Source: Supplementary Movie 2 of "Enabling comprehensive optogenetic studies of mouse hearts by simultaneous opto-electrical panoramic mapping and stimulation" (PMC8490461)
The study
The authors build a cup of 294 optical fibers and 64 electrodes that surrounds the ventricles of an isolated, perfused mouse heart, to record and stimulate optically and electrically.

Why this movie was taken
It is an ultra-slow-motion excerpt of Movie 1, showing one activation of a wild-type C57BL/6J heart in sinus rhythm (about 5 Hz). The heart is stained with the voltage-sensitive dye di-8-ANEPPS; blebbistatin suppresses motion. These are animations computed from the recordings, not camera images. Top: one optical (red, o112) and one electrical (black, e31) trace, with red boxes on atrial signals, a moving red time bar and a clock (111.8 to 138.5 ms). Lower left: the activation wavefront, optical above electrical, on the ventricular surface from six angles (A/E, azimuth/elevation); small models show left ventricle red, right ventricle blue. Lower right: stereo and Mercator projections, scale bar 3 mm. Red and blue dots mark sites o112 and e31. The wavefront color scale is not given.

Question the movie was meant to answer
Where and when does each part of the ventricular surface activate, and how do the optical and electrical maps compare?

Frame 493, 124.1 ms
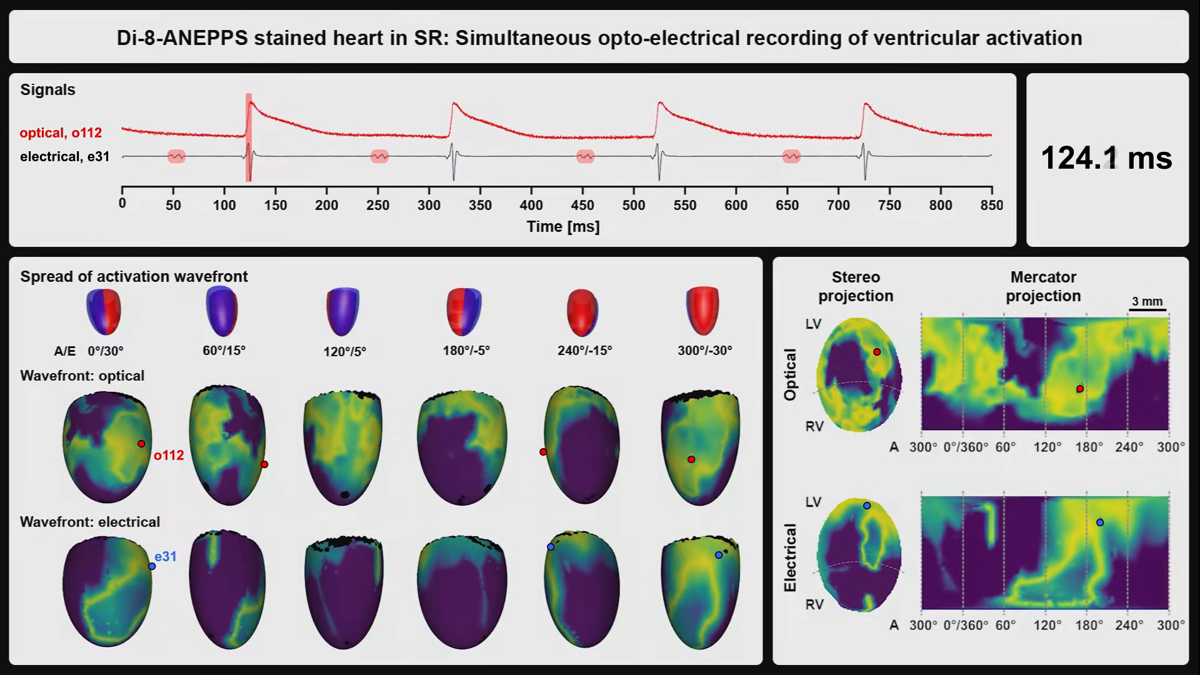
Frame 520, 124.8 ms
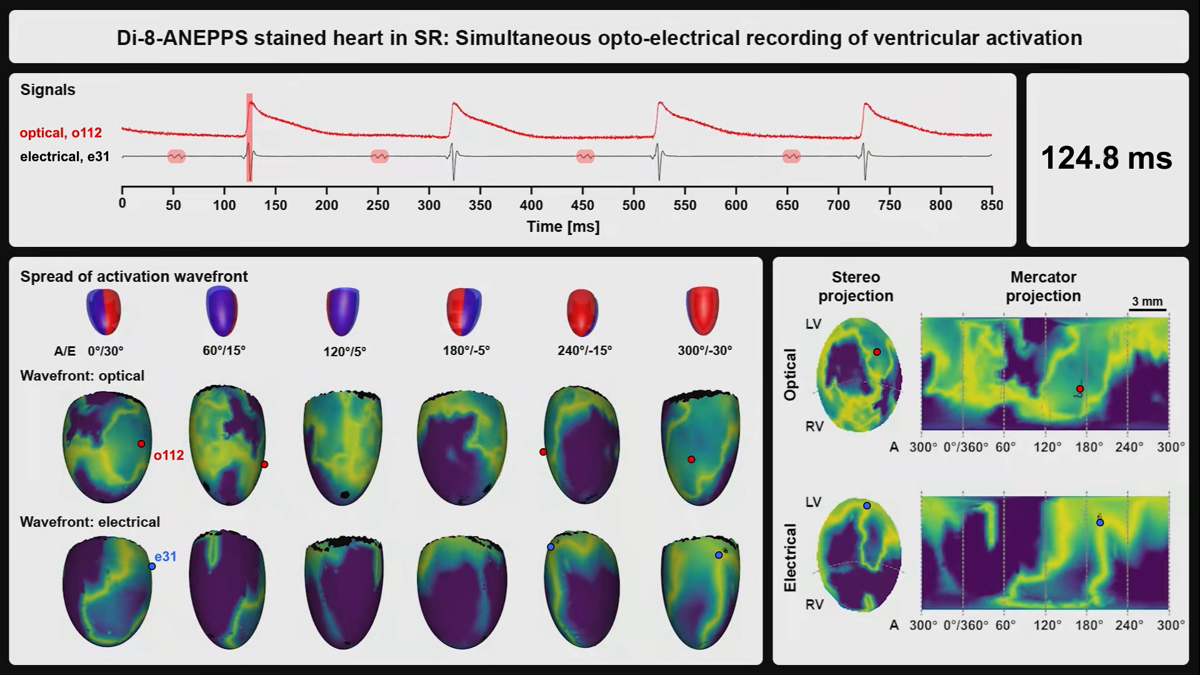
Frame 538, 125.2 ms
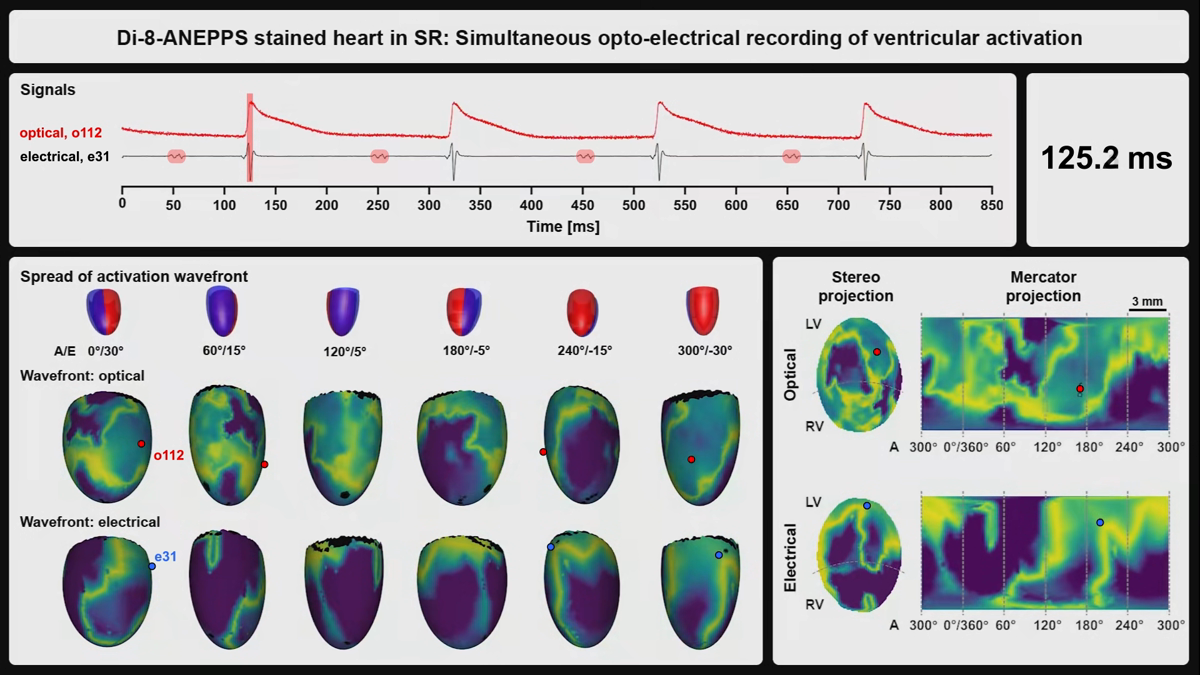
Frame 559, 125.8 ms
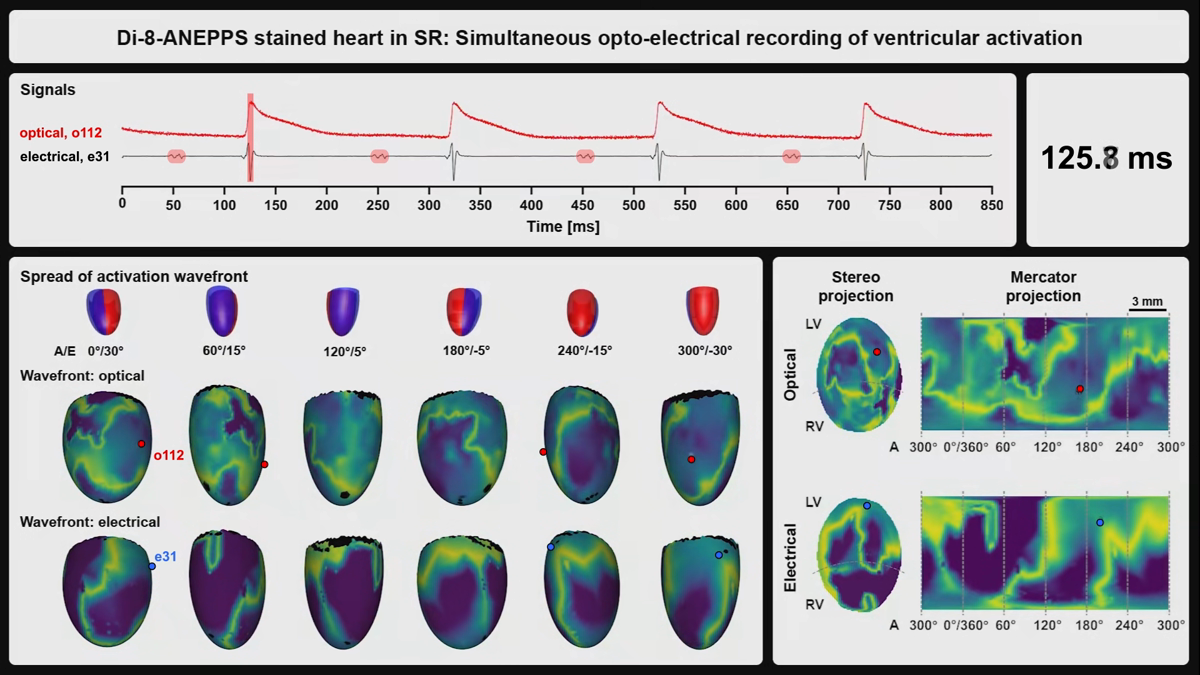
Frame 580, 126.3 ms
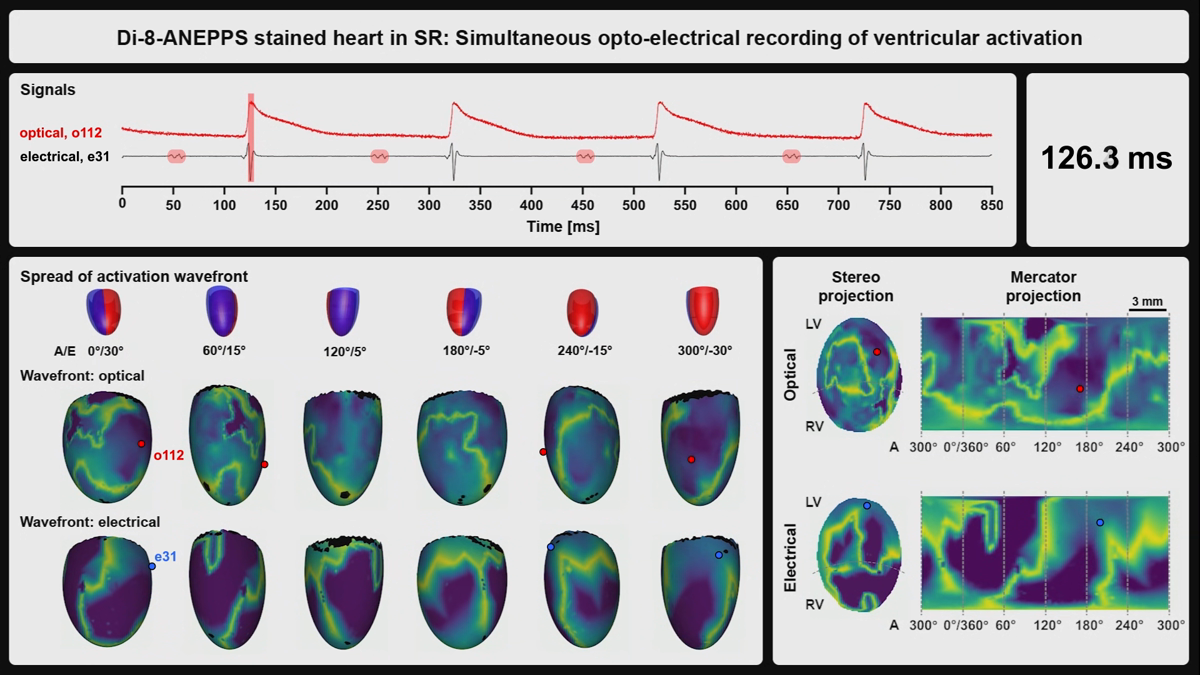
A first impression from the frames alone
The electrical RV wave runs against the dye's wave and up to about 9 ms later; it could be early repolarisation rather than activation. Seen: the dye times most of the RV wall near 124 ms, with a line moving from the upper wall to the apex. The electrodes show ordered fronts from the apex and margins that close on the mid-wall at about 133 ms. A smoothly moving front is not what random mistiming would give. Guess not raised in the notes: mouse ventricle has a strong, fast transient outward current, and its J wave follows the QRS directly. If the RV electrograms have a small activation deflection and a larger later one, the algorithm may have picked the later one. Repolarisation can run opposite to activation, which would explain the reversed direction. The o112 trace (on the LV) is already falling by 133 ms, so the timing is possible. The mouse RV wall is thin, so a separate layer several milliseconds late seems less likely. Poor electrode contact or far-field signals remain alternatives.

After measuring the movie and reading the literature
Dye map may see septum through right ventricle
In one mouse heart, in all four recorded beats, the dye map over the middle of the right wall runs about 6 ms ahead of the electrodes; light from the septum behind the wall is the likeliest but untested cause, and early recovery is unlikely.

The cause is untested: it needs raw right-ventricular (RV) optical traces beside their electrograms, and neither was available. What follows separates the measured mismatch from its likely explanation.

A mouse RV is a thin wall with the septum behind it. If the two fire at different times, a method that looks through the wall can disagree with one that touches its surface. I recovered one activation time per site from both maps. Over the left ventricle they agree (median difference -0.1 ms, none above 4 ms). Over the mid-wall of the RV the dye reads 124.4 ms and the electrodes 130.8 ms; the largest gap is 9.6 ms. This holds in 4 of 4 beats of one heart. The observation is real, but 'runs against' is too strong: 38% of local directions are opposed and 34% aligned.

Early repolarisation at the electrodes is not supported. The authors time the steepest downstroke of a unipolar signal; local recovery slopes upward there (established knowledge). In mice early recovery follows activation in the same direction (PMC7953022). The movie itself cannot show a second deflection, because every site is drawn as the same pulse.

I favour septal light in the dye signal, at about 60%. The paper describes two-phase upstrokes only over the RV and attributes them to septum plus free wall. In the movie some RV dye times jump about 10 ms within one fibre spacing, and one patch shifts from about 132.6 to 127.1 ms in one of four beats while the electrodes stay at 130.5 ms. That could be a timing rule switching between two components.

Several results weaken this. That patch matches the electrodes in neither state, and a second patch shifts only to an intermediate time. Late dye patches cover under 5% of the RV, agree with the electrodes only in the median, and do not form a clean second mode. In the paper's paced heart the dye was late, not early, and the authors think the derivative rule less sensitive to the septum. An early septum in sinus rhythm could reverse the sign, but that is inference.

Fig 2f, which the movies are said to animate, shows the lateral RV late in both maps. The movie contradicts it. A different timing rule, a different recording or an assembly error cannot be told apart here (about 25% without septal light).

Verdict: a real discrepancy in one heart, probably a measurement artefact of a kind the paper warns about. What is left as new is its sign and size in this movie.

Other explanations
1. Movie assembly or processing difference (other timing rule alone, another recording, fibre assignment), without septal light: about 25%. For: the movie disagrees with the figure and text it is said to animate. Against: LV agrees closely (median -0.1 ms), and no global shift or flip helps. Not separable without raw traces.

2. Poor contact or far-field timing at RV electrodes: about 8%. For: the sharp early strip near 40 deg looks like a few electrodes out of step; large electrical jumps. Against: RV electrical times repeat within 1.7 ms over 4 beats, 0 pixels above 3 ms, though a stable far-field would repeat too; Fig 2f has a similar late region.

3. Electrodes timed early repolarisation (first reader): about 4%. For: mouse early repolarisation is fast and gives a J wave. Against: eLAT is the steepest DOWNSTROKE of a unipolar signal, while local recovery gives a positive slope (established knowledge); upstroke averages 23 %APA/ms and 25% repolarisation takes roughly 10 ms (Fig 2c,d); early repolarisation follows activation in the same direction in mice; in Fig 2f dye UPSTROKES are late over lateral RV. Decisive tests not run: RV electrograms, 4-AP, optical repolarisation map.

4. Two RV layers truly activated several ms apart: about 3%. The wall is thin (established knowledge); untested.

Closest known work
Nearest: PMC8490461 (source, opened): same system and proposed mechanism. Left over as new: only the sign and size in this movie, a dye LEAD of about 6 ms at mid-RV in sinus rhythm (one heart), versus its reported LAG of 1-2 ms in a paced heart, and the mismatch with Fig 2f.
PMC7953022 (opened, passages): mouse early repolarisation follows activation, 4-AP reduces the J wave; bears against the repolarisation reading; no paired local electrograms.
PMC4400155 (opened, passages): rabbit LV, optical upstrokes combine depth-weighted and lateral parts; near-infrared dye, so light depth differs.
PMC9901579 (opened, passages): sheep, multi-component upstrokes timed by derivative peaks; no septum.
PMC6798176 (not opened; opening only): conduction slowing and optical upstroke.

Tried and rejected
Rotation, mirror and vertical flip of the optical map: none explains it. Second deflection in the movie: cannot be seen, fixed display pulse. Single-beat accident: excluded, 4 of 4 beats. Clean two-mode RV optical histogram: looked for, only a weak second rise. Beat-to-beat switching to the electrode time: one partial case in one of four beats, and a second patch against. Movies 3 and 4: not testable. Pixel registration to Fig 2f: figure file not available to scripts, by eye only. Searches for septal crosstalk in mouse RV mapping: no direct match beyond the source.

